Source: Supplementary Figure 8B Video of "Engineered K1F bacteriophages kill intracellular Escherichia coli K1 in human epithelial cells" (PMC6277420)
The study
The authors put a GFP gene into K1F, a bacteriophage specific for E. coli carrying the K1 capsule, and use live and fixed-cell microscopy to follow the phage and its host bacteria in cultures of T24 human urinary bladder epithelial cells.

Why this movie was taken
It is the with-phage half of a pair of live time-lapse movies; its partner (8A) shows T24 cells with bacteria and no phage. Here T24 cells were given E. coli EV36-RFP, a K12/K1 hybrid strain that displays the K1 capsule, and phage K1F-GFP. Red: RFP-expressing bacteria. Green: GFP-labelled phage. Blue: nuclear stain, probably NucBlue Live, as in the paper's live imaging. Grey is not identified in the available text; it may be SiR-tubulin (microtubules), but this is unsure. Live imaging was done on a spinning disk confocal microscope in Leibovitz medium. Single merged panel. Frame interval, total duration, time of phage addition relative to the first frame and scale are not given, and no clock or scale bar is visible in the frames supplied.

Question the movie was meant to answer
What happens over time to the bacteria and to the human cell when the phage is present?

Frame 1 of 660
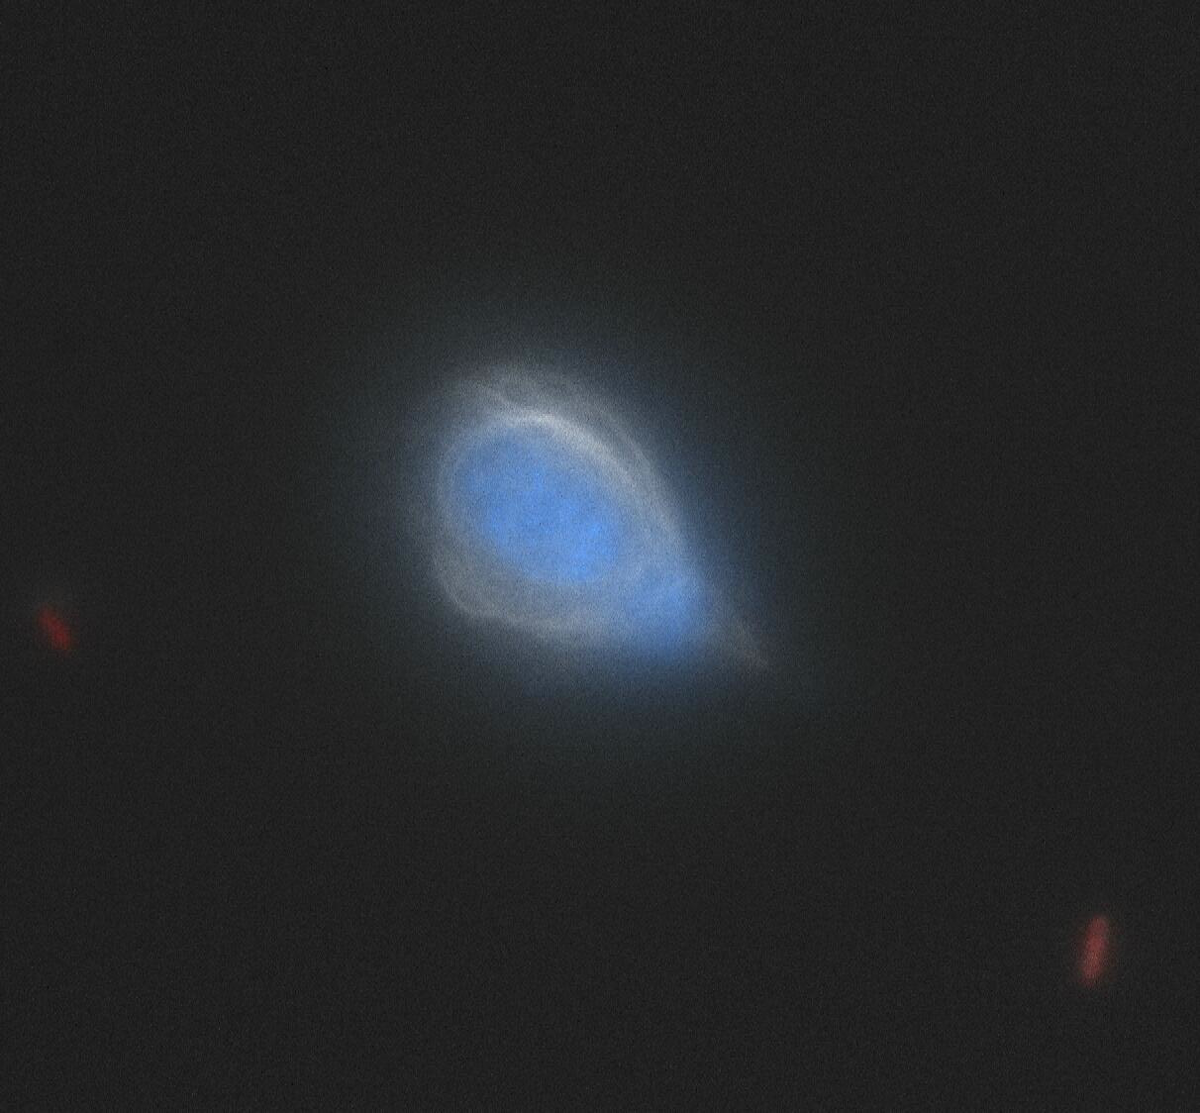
Three organisms share this dish: a human bladder epithelial cell, E. coli EV36 and a virus that preys on the bacterium. EV36 wears the K1 capsule, a coat of polysialic acid that resembles sugars on human cells and helps K1 strains evade immunity. From other work, K1F turns that coat into its receptor: its tailspike endosialidase binds and cuts the polysialic acid, letting the T7-like phage reach the cell surface, inject its DNA, replicate and burst the host, often within tens of minutes in well-growing cultures. The experiment asks whether this killing holds bacteria in check beside a human cell, and how that cell fares.

At the start, bacteria are scarce. Two RFP-filled rods lie well away from the T24 cell, and their retained RFP suggests that they are unlysed. No distinct K1F-GFP signal stands out, so infection is not yet evident, although single virions could be too dim to see. The T24 cell is compact and teardrop-shaped, with a smooth oval nucleus wrapped in curved fibres, probably microtubules if the unidentified label is SiR-tubulin. It shows no blebbing or nuclear fragmentation, but a smaller DNA-stained body near its tapered end could be a nuclear lobe, a micronucleus or out-of-focus material.

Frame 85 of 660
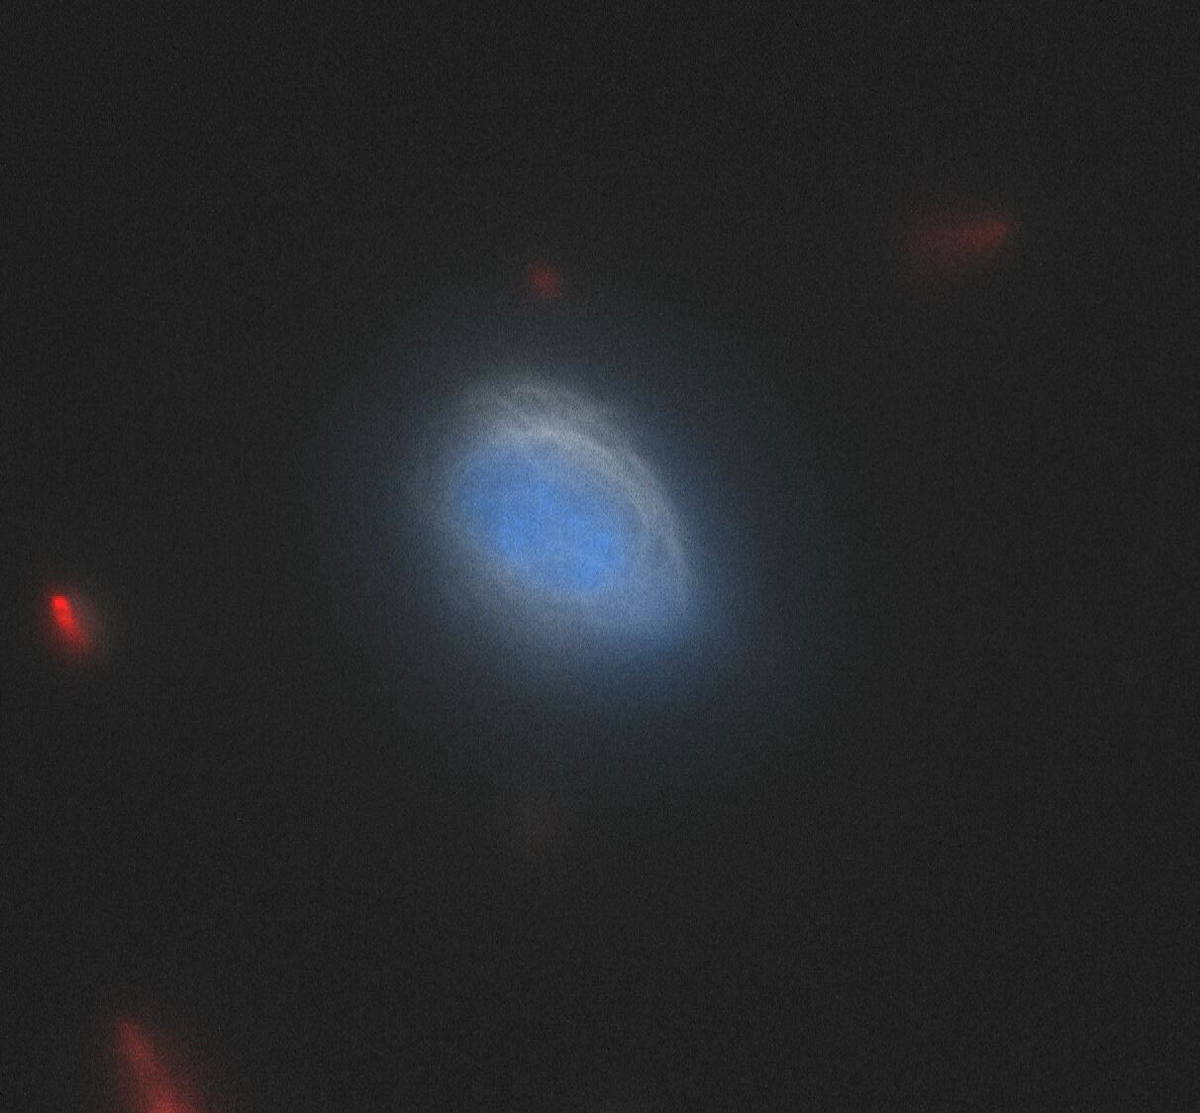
The bacteria are still living ahead of any visible phage attack: EV36 is becoming more common around the T24 cell, with four or so RFP-filled bodies now, up from two. This gain is mostly arrival: the first rods leave view, new ones enter from the edges, and several drift in and out of focus, as free-floating or swimming cells would. The most complex newcomer is a linked group beyond the T24 cell's flank. In its sharpest view it shows two rods side by side and a third set at an angle; after turning it looks like one long, two-part rod. Its apparent bending is therefore mostly rotation of a fixed group. Daughters that never separated would give this, but so would adhesion. No clear K1F-GFP signal or lysis appears, so phage may be scarce, still unattached or too dim to see.

The T24 cell has lost its visible tapered tip and looks rounder. It may have retracted this weakly attached end, but the fibres and the small DNA-stained body blur at the same time, so focal drift could explain much of it. Its nucleus stays smooth and intact, with no sign of death.

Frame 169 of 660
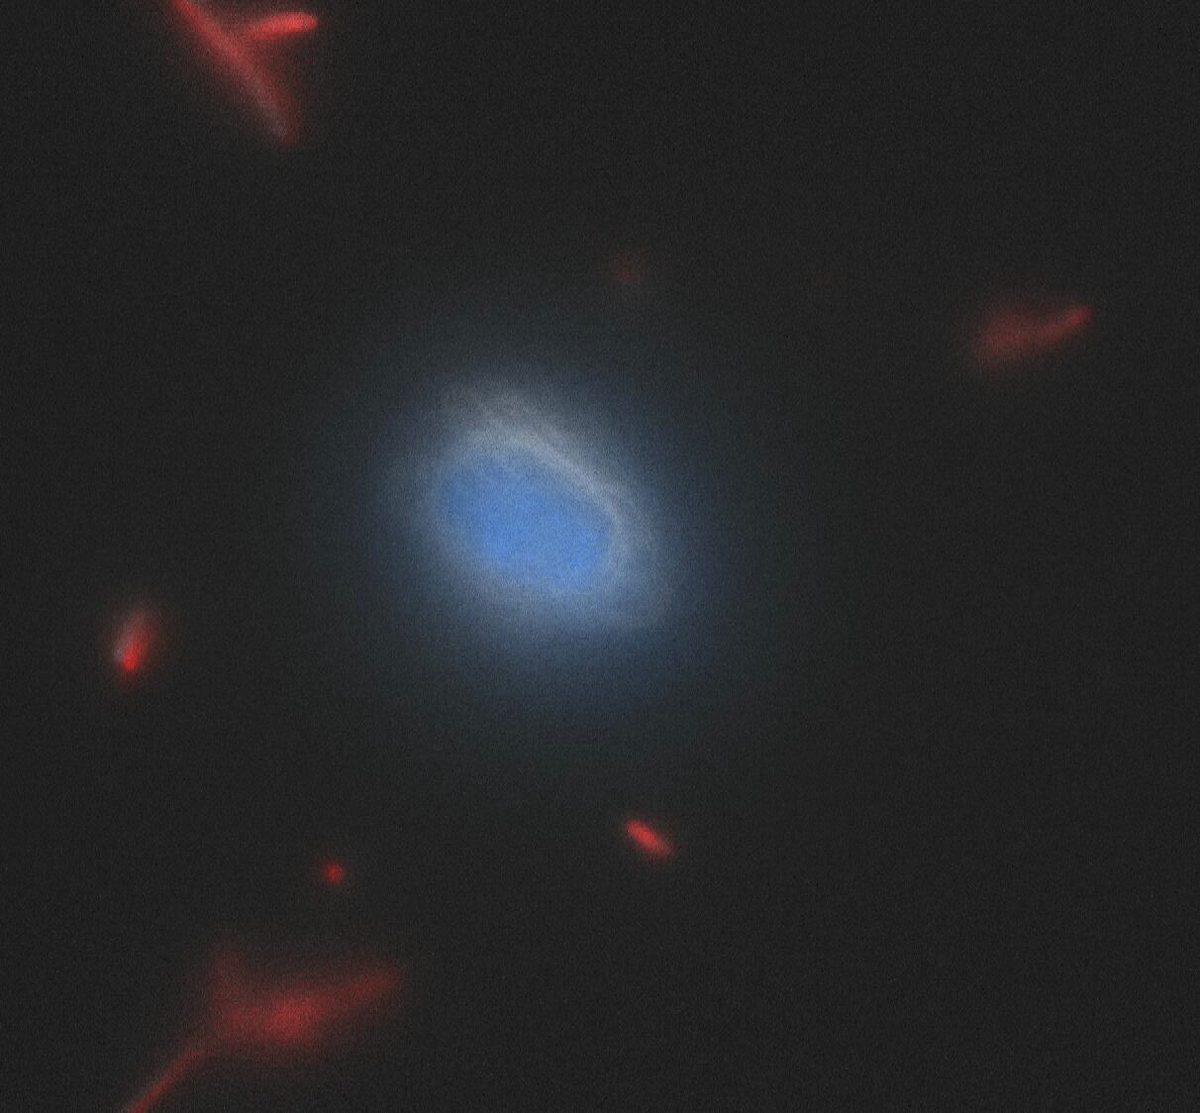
EV36 is still gaining ground, now as linked groups as well as single rods. The group that arrived earlier beyond the T24 cell's flank keeps tumbling as a unit, showing a V of two rods with a third attached, and does not come apart. A branched cluster drifts in and also stays together, one arm ending in a long thin extension. Near another edge, a rod several times the usual length is joined by a second at an angle. Daughters that remain attached after division would give such groups, though adhesion could too; the long forms may be chains or undivided filaments. Because the groups enter from outside the field, growth here is unproven. Grey images offset from some RFP rods probably mean bacteria moved between channel exposures, not that phage bound them. No clear K1F-GFP signal or lysis is visible.

The T24 cell stays compact, its nucleus unbroken. Its fibres curved sharply around a blunt end before blurring again, which favours real retraction of the tapered tip over focal drift alone.

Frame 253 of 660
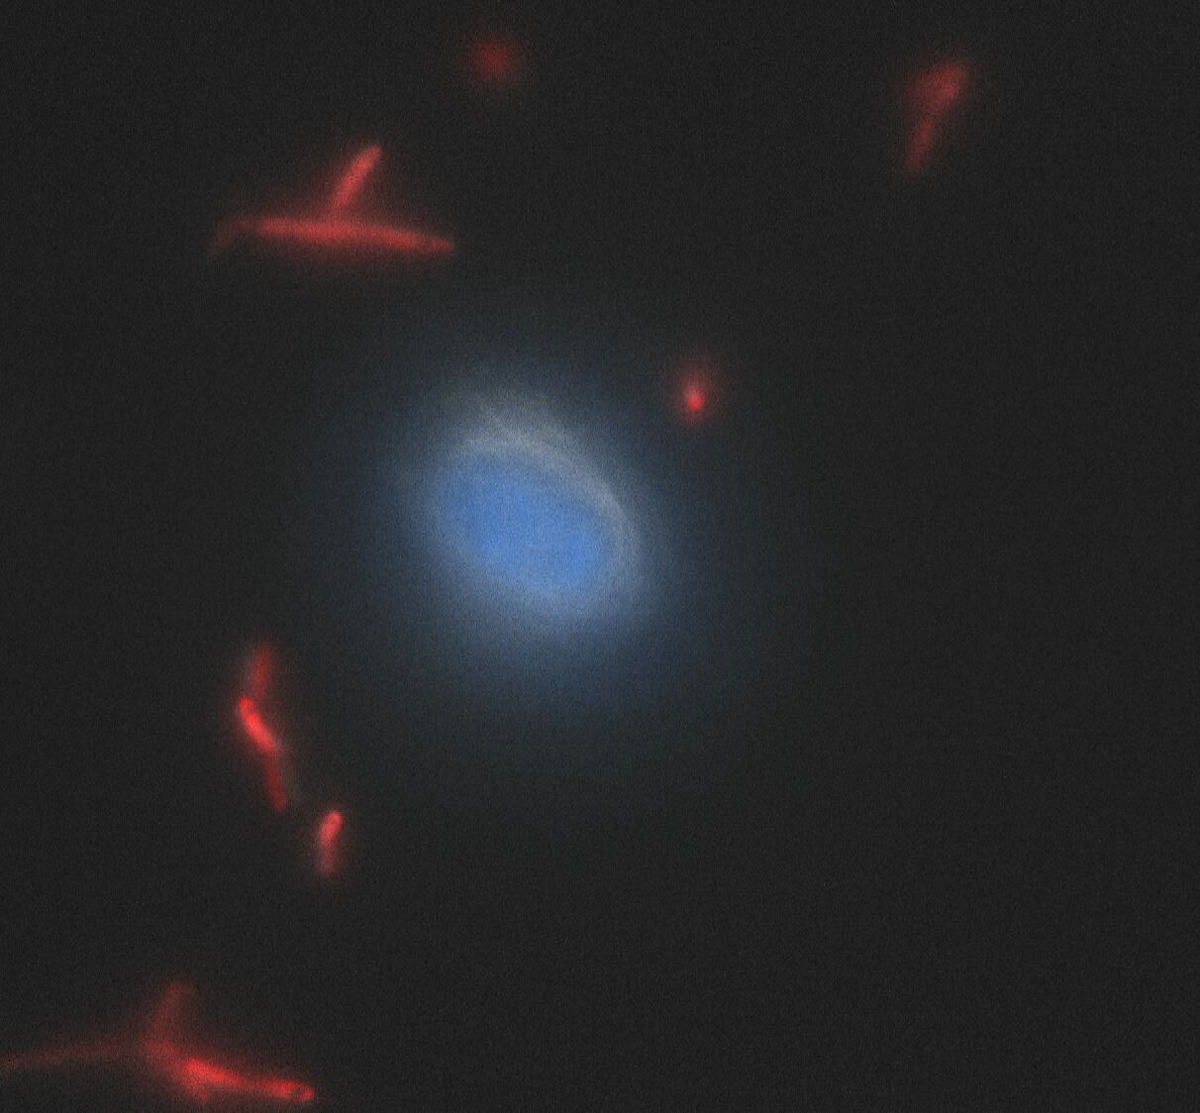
EV36 is persisting around the T24 cell as durable multicellular groups, with no sign yet that K1F is breaking them. The T-shaped group, a long body with a shorter rod attached partway along its side, pivots one way and then back while keeping its shape. The V-shaped group and the branched cluster also stay together, so these are firm links rather than chance overlaps. The side-on junction suits adhesion, or a chain that buckled while growing, better than simple end-to-end division. A zigzag chain of about three cells also comes into focus.

One bacterium is not a rod. An evenly RFP-filled disc, about twice the width of a rod, drifts above the T24 cell and stays circular each time it sharpens, while nearby rods turn freely. That fits a truly round cell better than a rod seen end-on. A weakened wall would cause this; phage lysis enzymes are one possibility, other stress another. It keeps its RFP, so it has not burst.

The T's tip swings close to the T24 cell and away, so any contact did not hold. No clear K1F-GFP appears, and the T24 nucleus is essentially unchanged.

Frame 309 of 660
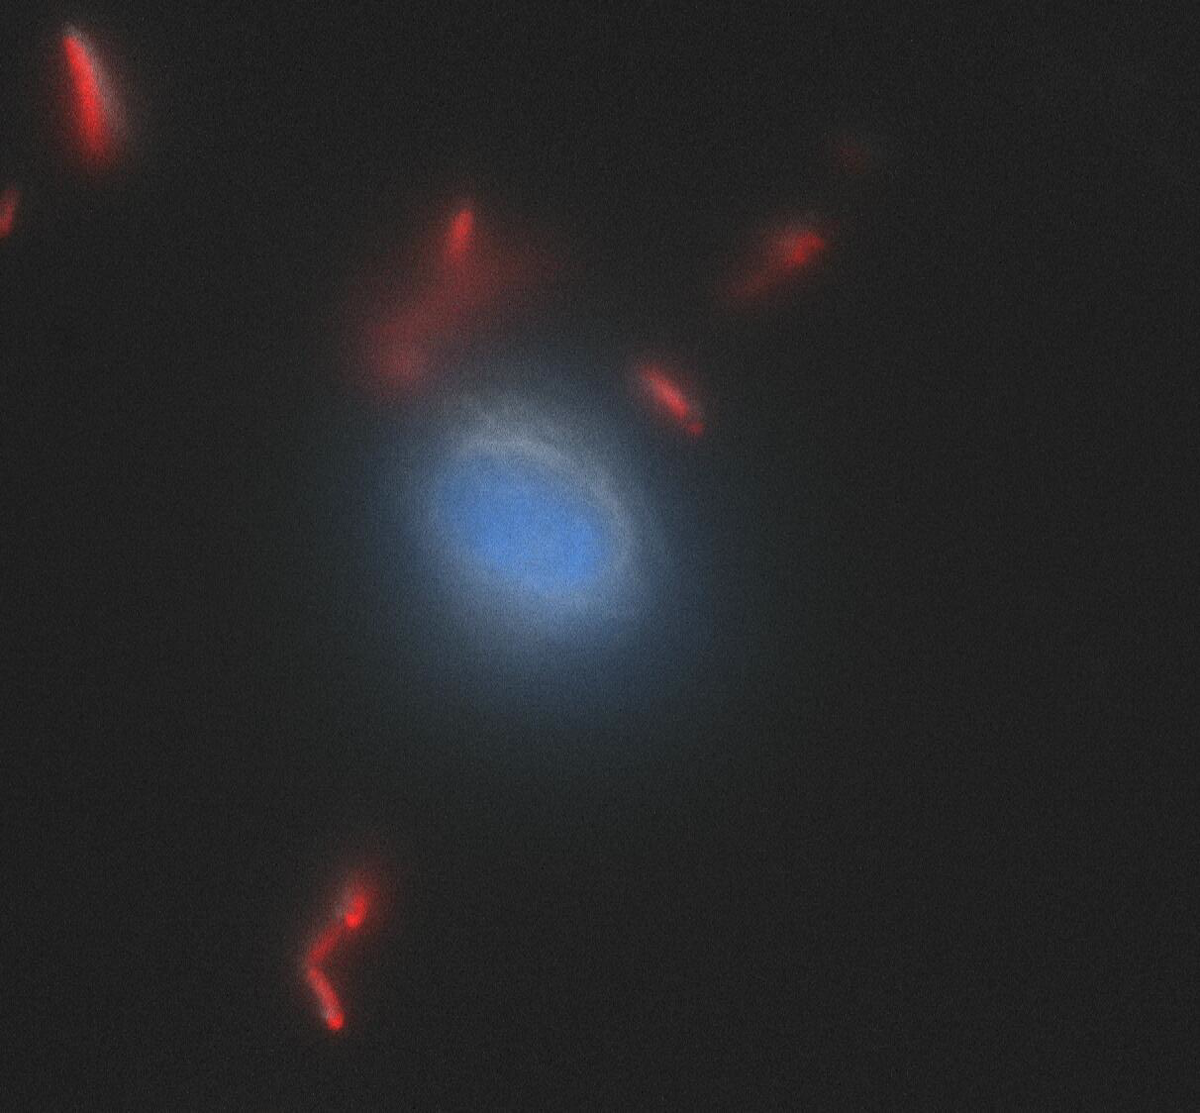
EV36 still shows no sign of phage killing; its linked groups are tumbling in three dimensions close to the T24 cell. The T-shaped group swings toward the cell's blunt end, and its long body spreads into a diffuse RFP haze while the short arm stays sharp. This could be mistaken for lysis, but the body blurred and came back into focus earlier in the interval, and freed RFP should disperse quickly rather than linger as an elongated patch. Tilting out of focus is therefore more likely.

A round, RFP-filled cell, probably the one seen before, passes beside the T's short arm and later lies between the T and the T24 cell. It is still a full disc each time it sharpens, so its rounding has lasted without bursting. Beside the zigzag chain, a rod that looked separate lines up with one end, and the two then move together; it may have adhered, or been attached all along through an out-of-focus segment. The branched cluster drifts out of view as a bright long rod arrives, so traffic hides any growth or loss. Rods pass near the T24 cell without one clearly staying attached. No distinct K1F-GFP appears.

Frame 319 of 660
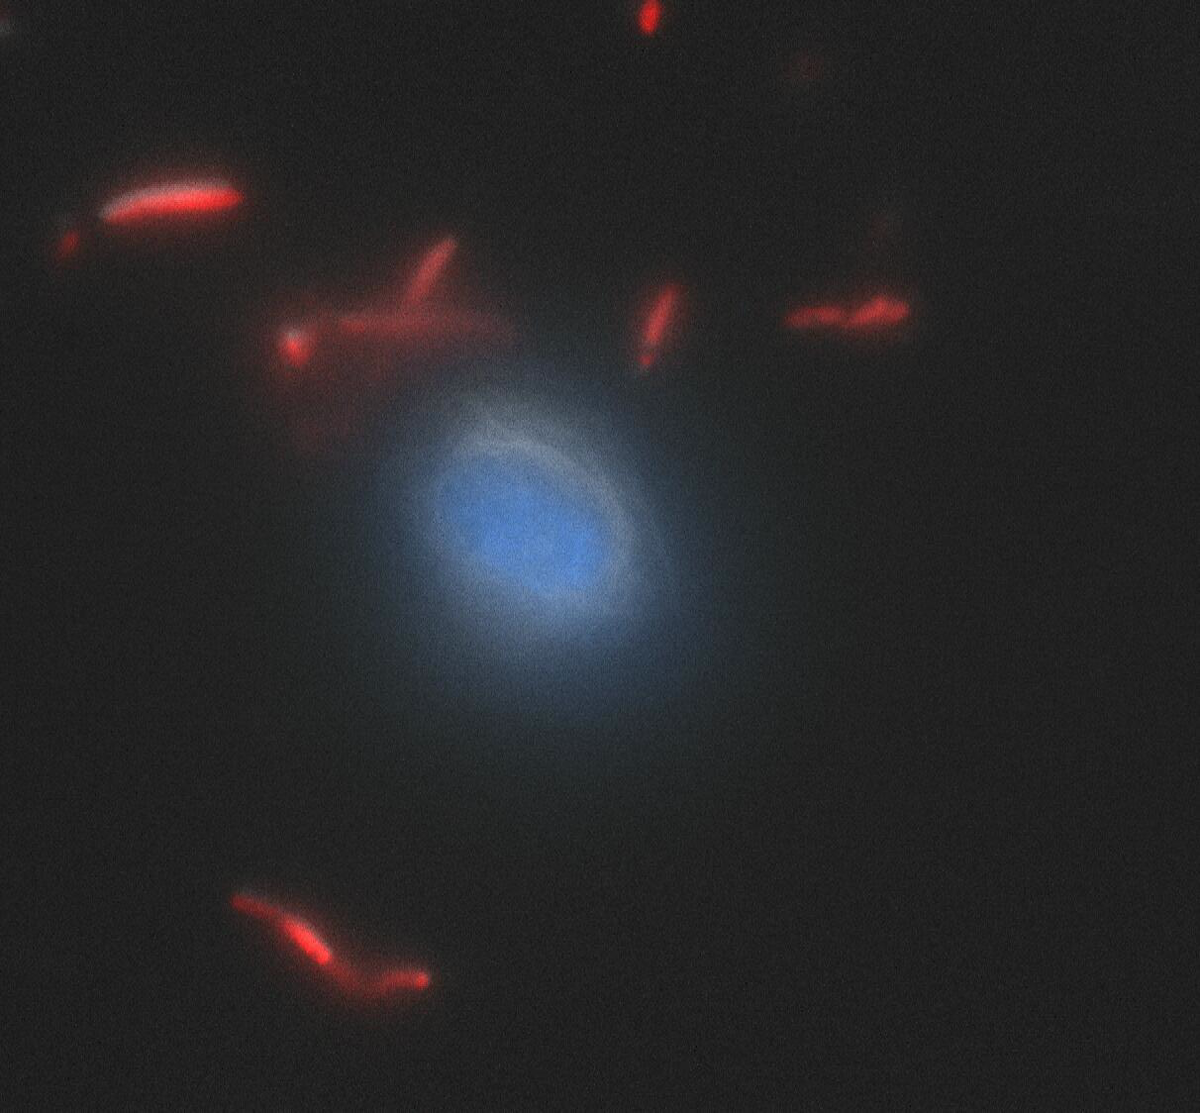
The T-shaped EV36 group turns out to be intact: its RFP haze resolves back into a long body with the short arm still attached, which strengthens tilting over phage lysis, since RFP freed from a burst cell would not regather. A compact bright spot now marks the body's far end, with faint RFP beyond it toward the T24 cell. The spot is probably a bacterium seen nearly end-on where the chain turns through the focal plane, rather than a focus of phage assembly, as no K1F-GFP accompanies it.

The other bacteria also keep their links. The zigzag chain opens from a sharp V into a shallower curve, through rotation or flexible joints. The V-shaped group beyond the T24 cell, blurred for a time, sharpens into two kinked, end-to-end segments: the same linked rods turned to a new angle, still RFP-filled. The long rod swings through a wide angle with no visible septum, so it may be a filament.

A single rod pivots beside the T24 cell, then moves off, so no lasting adhesion forms. The T24 nucleus and fibres are unchanged.

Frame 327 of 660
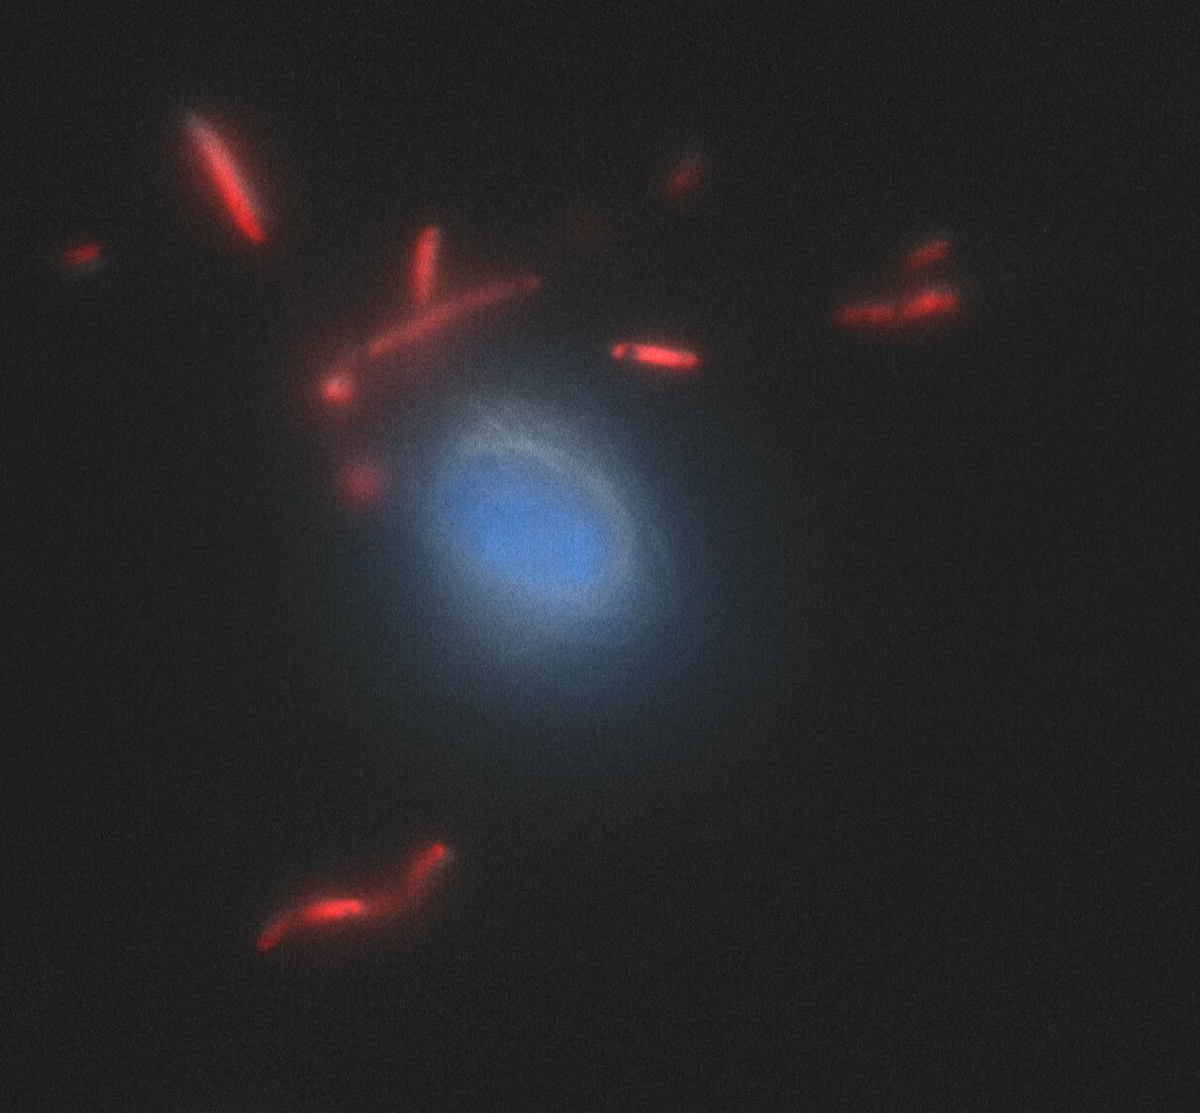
EV36 continues to tumble as intact groups, with no visible phage killing. The faint RFP beside the T-shaped group resolves into a round body next to the T24 cell. It comes close to the T's bright end spot, then ends up farther from it, so the two need not be joined. Its outline is circular and as broad as the round cell seen earlier, so it is probably that cell returning, with its wall relaxed but unburst. The T's own end spot is more likely a rod pointing along the line of sight.

The T, the long rod and the zigzag chain all turn in the same sense, perhaps through a shared slow flow. The long rod turns past vertical without hinging, which favours one stiff filament, while the zigzag keeps changing its curve.

The rod nearest the T24 cell again shows a gap in RFP near one pole, probably an off-centre septum or an RFP-excluding inclusion; no K1F-GFP fills it. A short rod travels with the V-shaped group, and may be its third member. The T24 nucleus and fibres remain unchanged.

